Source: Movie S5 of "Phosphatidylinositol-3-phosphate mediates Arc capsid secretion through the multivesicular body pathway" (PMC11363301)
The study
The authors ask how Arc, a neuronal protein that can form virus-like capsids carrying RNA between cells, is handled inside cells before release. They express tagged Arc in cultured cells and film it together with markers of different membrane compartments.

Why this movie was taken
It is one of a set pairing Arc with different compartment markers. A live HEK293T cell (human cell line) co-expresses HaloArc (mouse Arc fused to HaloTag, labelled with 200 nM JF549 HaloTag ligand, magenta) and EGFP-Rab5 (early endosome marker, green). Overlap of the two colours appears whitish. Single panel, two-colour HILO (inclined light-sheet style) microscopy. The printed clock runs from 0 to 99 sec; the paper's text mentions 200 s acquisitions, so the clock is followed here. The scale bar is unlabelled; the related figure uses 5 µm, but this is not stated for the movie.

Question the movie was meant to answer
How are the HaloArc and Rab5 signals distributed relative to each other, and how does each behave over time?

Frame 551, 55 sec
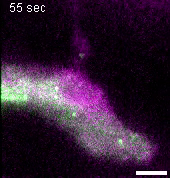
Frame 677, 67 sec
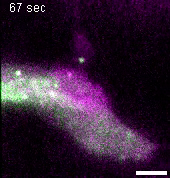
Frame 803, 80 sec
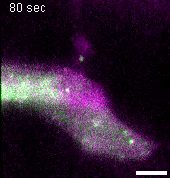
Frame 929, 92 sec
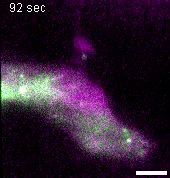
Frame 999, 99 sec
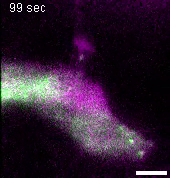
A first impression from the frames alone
Arc gathers into a Rab5-poor bulb while the process looks fainter on both sides of it. Seen: early on, Arc forms a faint, fairly continuous haze along the process, with a broad base joining the cell body. From about 54-62 sec the haze becomes a compact bulb, roughly 3 µm across by eye if the bar is 5 µm. It brightens to the end, while the distal process and the neck toward the cell body look fainter than at the start. The notes report the swelling brightening but not the thinning on both sides. The bulb ends slightly nearer the cell body than the early beaded haze. Established: thin cell processes can bead, and retraction fibres of migrating cells can carry vesicular swellings (migrasomes) that can be released. Inference: the process may be retracting or beading, so that its Arc is swept into one bulge, a possible precursor of a shed Arc-containing body. Focus drift into one part of a tilted process could mimic this. No detachment or release is seen.

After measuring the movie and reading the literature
Arc-filled bulge swells on a thin cell process
In the one filmed cell process available, a bulge became about 2.7 times brighter for the protein Arc in 100 seconds while its neck to the cell dimmed, but the signal lost nearby is less than the bulge gained, so sweeping along the process cannot be the whole story.

This is one event on one process in one cell, and the tests that would decide its cause (a volume or membrane marker, z-stacks, HaloTag alone in a like process) cannot be run on the available files. Five other movies contain no comparable process; the HaloTag-only movie lasts about 5 s.

The bulge itself is real. Arc signal between the base endosome and the distal shaft rises 2.7-fold over 100 s while the cell and nearby background dim. The rise survives every background, box and display gamma tried, at 1.9- to 4.2-fold from a slightly later baseline. It does not begin at 54-62 s: a beaded triangular widening is there from the first seconds and condenses unevenly into a tilted body about 2.5 x 2.9 µm, if the bar is 5 µm.

"Fainter on both sides" is half right. The neck toward the cell loses about three quarters of its signal. The distal shaft does not lose signal once bleaching is allowed for; next to the bulb it broadens as its peak falls, with the product unchanged.

Sweeping along the process is therefore incomplete as a source. Local losses are 43-46% of the gain raw and 21-23% bleach-corrected, and 16-60% across all settings. Some sweeping is likely, because neck loss coincides with bulb gain at 44-60 s. But in the last 20 s, when the bulb grows fastest, neck and distal losses cover about a tenth of the gain. The rest comes from outside the segment or from a change in depth.

Whole-field defocus is unlikely, since the endosome and lobe puncta keep their widths. Local tilting into the light sheet remains open, and the broadening distal segment fits it.

"Rab5-poor" is weak: green is clipped to zero over most dim pixels, and the adjoining Arc-rich shoulder is also green-poor, though less so than the bulb.

My best explanation is ordinary: a flat widening fills and rounds up with soluble Arc as the cell changes shape, perhaps with axial movement. Inflow and solubility are inferred. Enrichment of Arc over volume, assembly, detachment and release are not shown.

The paper prints this process in Fig. 4A; the late bulge is visible in its Arc montage, but only Rab5 puncta are marked, and the passages I read do not discuss it. Fig. 2 and Fig. S6 show other cells. The nearest paper opened describes swellings and pearling on thin membrane processes; Arc-vesicle release at protrusions is cited in a review. What remains new is one Arc-filled example.

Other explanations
1. Local axial movement, the bulb tilting or rising into the HILO sheet (about 30%; may add to the first). For: gain exceeds local loss; the adjacent distal segment broadens at constant integral, as a tilting or defocusing filament would. Against: the bulb's relative edge gradient does not sharpen; whole-field focus drift is unlikely because the near-base endosome keeps sigma 1.5-2.0 px and does not co-vary with the bulb (r=0.02), and lobe puncta keep about 1.5-2.1 px apart from failed fits at 65-75 s. Those landmarks do not exclude local tilt.
2. The reader's sweep or beading, as main source (about 12%). For: neck loss coincides with bulb gain at 44-60 s (-117 against +241 per s); loss/gain reaches 0.46 raw at gamma 1 and 0.60 at gamma 2.2. Against: no distal loss after bleach correction; at 78-99 s bulb +341, neck -9, distal -31 per s; bleach-corrected loss/gain is 0.41 at most. A partial contribution is likely.
3. Arc-specific assembly or precursor of a shed Arc body (about 5%). For: brightness rises more than width. Against: no detachment; no volume or membrane reference; the paper's Arc clusters are puncta, unlike this diffuse body.
4. Part of a neighbouring cell (about 3%). For: the process leaves the frame toward out-of-frame haze, low green. Against: Arc/Rab5 endosomes lie at both ends of the process.
5. Display or bleaching artefact (under 1%): surroundings dim, and the rise survives every background and gamma tried.

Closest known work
Nearest opened: PMC9950420 (passages). Local swellings on retraction fibres and pearling of tubes pulled from HEK293T membrane vesicles, growing to several microns. Same: micron-scale bulge on a thin process. Differs: membrane dyes and TSPAN4, no Arc; cell imaging there is over hours at 4-min intervals. What is left as new is only that one such bulge, in an Arc-overexpressing cell, is full of HaloArc and brightens within 100 s.
PMC11257967 (opened, passages): review citing Alicia et al. 2024, that IRSp53 aids Arc oligomerisation at membrane protrusion sites and EV release. Same: Arc at protrusions. Differs: EV budding in neuronal cells, not a swelling. The primary paper was not found in the searches.
PMC7982473 (opened, passages): purified Arc deforms GUV membranes; no cells.
PMC4476149 (opened): no match for bulge or swelling terms.
PMC7617726 (not opened; abstract opening only): review of migrasomes as local swellings enclosing cytoplasm.
PMC11363301 (source, opened): bulge visible in Fig. 4A, not described in the passages read.

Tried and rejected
Global focus drift: endosome and puncta widths steady. Registration shift was not trusted as stage drift, because its region contains the moving process and cell edge. Saturation, duplicates, bleaching: rejected. Clean Rab5 exclusion: not provable with green clipped. My first claim that local loss is at most 30% of the gain: too strong; including endosome rows and display gamma it is 16-60%. Near-base endosome as one object going in and out of focus: its amplitude jumps 83 to 263 at 60-62 s and drops 219 to 78 at 84-86 s with position shifts and near-constant width, so vesicle exchange or axial motion is likelier. Repeats: no comparable process.

